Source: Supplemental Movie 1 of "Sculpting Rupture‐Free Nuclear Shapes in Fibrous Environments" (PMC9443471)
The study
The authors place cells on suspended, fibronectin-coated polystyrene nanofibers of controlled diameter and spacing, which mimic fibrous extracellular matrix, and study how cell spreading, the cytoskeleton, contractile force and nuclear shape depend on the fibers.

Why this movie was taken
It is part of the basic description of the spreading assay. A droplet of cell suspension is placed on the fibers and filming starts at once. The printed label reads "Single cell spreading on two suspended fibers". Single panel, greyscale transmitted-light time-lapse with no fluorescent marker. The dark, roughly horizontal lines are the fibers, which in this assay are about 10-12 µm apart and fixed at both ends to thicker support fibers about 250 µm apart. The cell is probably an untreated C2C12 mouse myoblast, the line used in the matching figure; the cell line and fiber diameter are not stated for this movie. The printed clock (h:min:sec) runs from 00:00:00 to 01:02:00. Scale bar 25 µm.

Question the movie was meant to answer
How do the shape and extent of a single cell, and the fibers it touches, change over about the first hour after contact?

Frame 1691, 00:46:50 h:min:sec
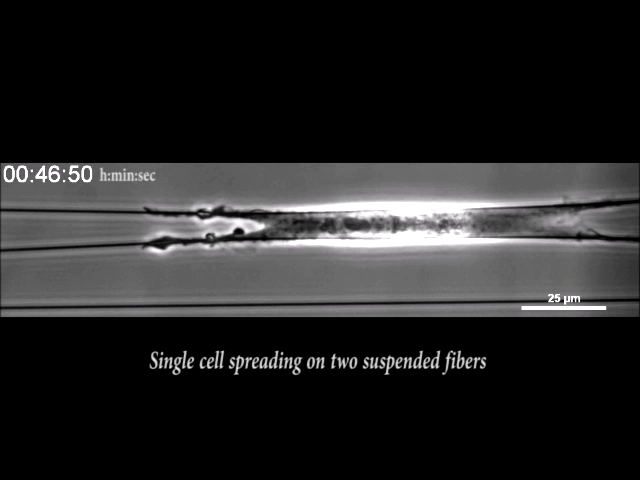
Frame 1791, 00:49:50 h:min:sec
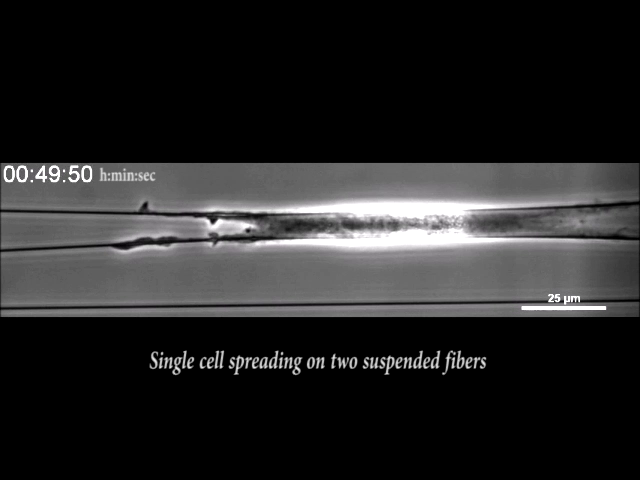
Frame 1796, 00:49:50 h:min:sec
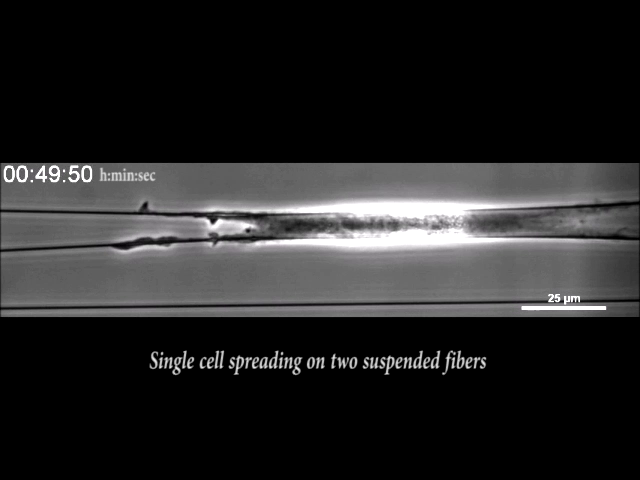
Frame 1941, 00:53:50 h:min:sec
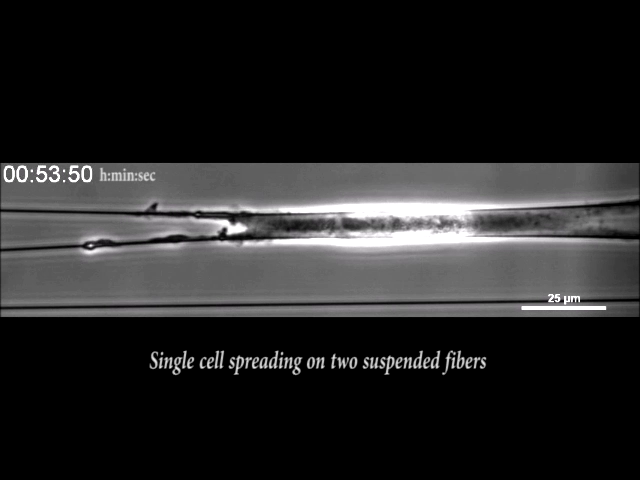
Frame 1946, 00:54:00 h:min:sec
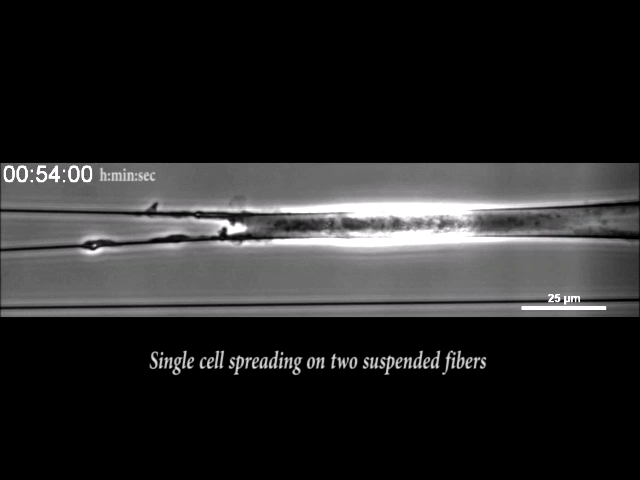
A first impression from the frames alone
Remnants of the broken bridge may persist as a facing pair of knobs that travel to the free edge together. Seen: the two arm tips meet across the gap at about 00:40:40 and separate by about 00:42:00. At 00:44:20 a knob with a bright core sits on each fiber, close to the former bridge site and at nearly the same axial position. The pair still face each other at 00:49:40, nearer the body, and crowded knobs face each other at the free edge from 00:51:30 to 00:55:00 before merging by about 00:57:50. Earlier notes treated the folds one by one and did not connect them to the bridge. Established: loosely coupled membrane and actin can ride retrograde flow. Inference: both arms may flow rearward at similar speed, or a thin tether left by the bridge may hold the knobs in register, so that a failed bridge later helps close the gap at the cell edge. Knob identity is uncertain in the sampled views because the folds reshape.

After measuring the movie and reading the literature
Bridge remnants drift back separately, not as pair
In one cell, two arms briefly touched and parted, and each left a lump that slid back toward the cell body; the lumps overtook one another rather than staying face to face, which speaks against a tie holding them together.

First, what could not be tested: there is one contact event in one cell, no actin or membrane label, and no cut of a possible tether. The cause of the motion is therefore inferred.

As this cell spreads along two suspended fibers, each arm at its left end throws up dark folds. The first reader proposed that two lumps left by a brief bridge travel to the free edge as a facing pair, perhaps held by a thread.

The first half holds for this event. A blunt rod from the upper arm meets an upturned fold from the lower arm at about 40:40-41:50, then they part. The lower fold curls into a ring; the upper rod drops onto its fiber as a bright-cored loop and becomes an inward notch by about 48 min. Both contact ends move rearward to the free edge. The links are by eye, and the upper one passes through a large reshaping.

The facing-pair half fails. The upper lump trails by 2.1 um at 48 min, draws level at 50.0 and leads by 3.0 um at 52.5. The pair is the worst-registered of 6 pairs at 48-50.3 min, worst of 3 over 48-56 min, and third of 6 from 51.5 min, when it is fairly steady. So its register never beats chance neighbours, though late on it is no worse. The lower lump stays closer to an unrelated fin (SD 0.26 um) than to its partner (1.56 um). The facing position at 49:40 is where the tracks cross.

Such lumps do not seem to need a bridge. Four of four other tracked folds move rearward, two of them older than the contact. In one earlier episode the upper tip curls into a bright spiral and rides back without that tip touching the other arm. On a single fiber, rearward streaks are also seen by eye.

The lumps do not visibly fuse; the upper is absorbed first. One result goes against a purely passive role: the edge advanced 2.1 um in about a minute as the upper lump was absorbed. But it then nearly stopped, had been slowest at 53-56 min, and a dark lump joining the sheet shifts the measured edge by itself. Help in closing the gap is unproven, not excluded.

The likely reading is ordinary rearward transport of folds, separately on each arm, at speeds compatible with published lamellum flow. The paper uses this movie only to illustrate protrusion along fibers; supplementary figure images were not viewed. The nearest work opened describes ruffle-derived twines bridging fibers. The other two-fiber movies are too coarse for a repeat.

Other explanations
1. Thin tether holding register: about 4%. For: near-equal position at ~44-45 and 50 min, steadier separation after 51.5 min; mid-gap brightness has shallow dips near the knobs at frames 1597-1645. Against: they overtake each other and part by 3 um; speeds at 48-50.3 min are 1.14 and 0.09 um/min; at 1789-1817 the gap at the knobs is bright, not dark. Phase halo makes the profile weak either way: the later dip at x about 230 is where the upper notch itself protrudes. A slack sub-resolution strand is not excluded, but would not hold register.
2. One shared rearward speed: about 5%. For: similar speeds after 51.5 min. Against: 1.17 and 0.60 um/min over 48-56 min.
3. Knobs unrelated to bridge ends: about 8%. Against: frame-to-frame continuity, by eye; weakest for the upper knob at 1697-1745.
4. Remnants help close the gap: about 12%. For: the edge moved 2.1 um in about 1 min as the upper knob was absorbed. Against: the edge was already advancing, was slowest on average (0.29 um/min) at 53-56 min with the knobs beside it, and nearly stopped after absorption; a dark knob joining the sheet shifts the measured edge by itself. Not separable with one event.
5. Drift or display artefact: under 2%. Third fiber still; folds in the same frames move at different speeds.

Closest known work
Nearest: PMC7374753 (opened, passages). Twines arise from actin ruffles, swing in 3D, engage a neighbouring suspended fiber, and a lamellum fills in. Same: folds crossing the gap between suspended fibers. Differs: successful engagement; no failed contact with remnant transport in the passages read.
PMC2535565 (opened, passages): phase-contrast features in spreading cells move rearward, 0.5-7 um/min in lamellipodium and 0.05-2.5 in lamellum. Same: rearward phase-dense features. Differs: flat substrate.
PMC10497540 (opened, passages): ruffles coil around suspended fibers at protrusion tips; follows rotation, not axial travel of a pair.
PMC9982589 (opened, passages): tip coiling and actin retrograde flow in cells on fibers; no bridge remnants in the passages read.
PMC11507850 (ruffle review): title and abstract only.
What is left as new: only the description of 1 failed contact whose two ends are each carried back and absorbed.

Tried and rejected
Automatic fiber-following strips jumped, so fixed straight-segment lines were used. Knob tracks are seed-guided with a 5 px search band, so they are not independent of the eye; only displacements of several pixels are interpreted. Velocity correlations do not single out the pair (0.38, against 0.86, 0.67 and 0.56 for some unrelated pairs) and were not used as evidence. Upper-knob centroid before 48 min and automatic tracking of the early curl were unreliable. The mid-gap tether profile is inconclusive because of phase halo. Movies 2-5 are too coarse for a repeat. Every fourth file frame is kept, which still samples the 10 s steps nearly fully.

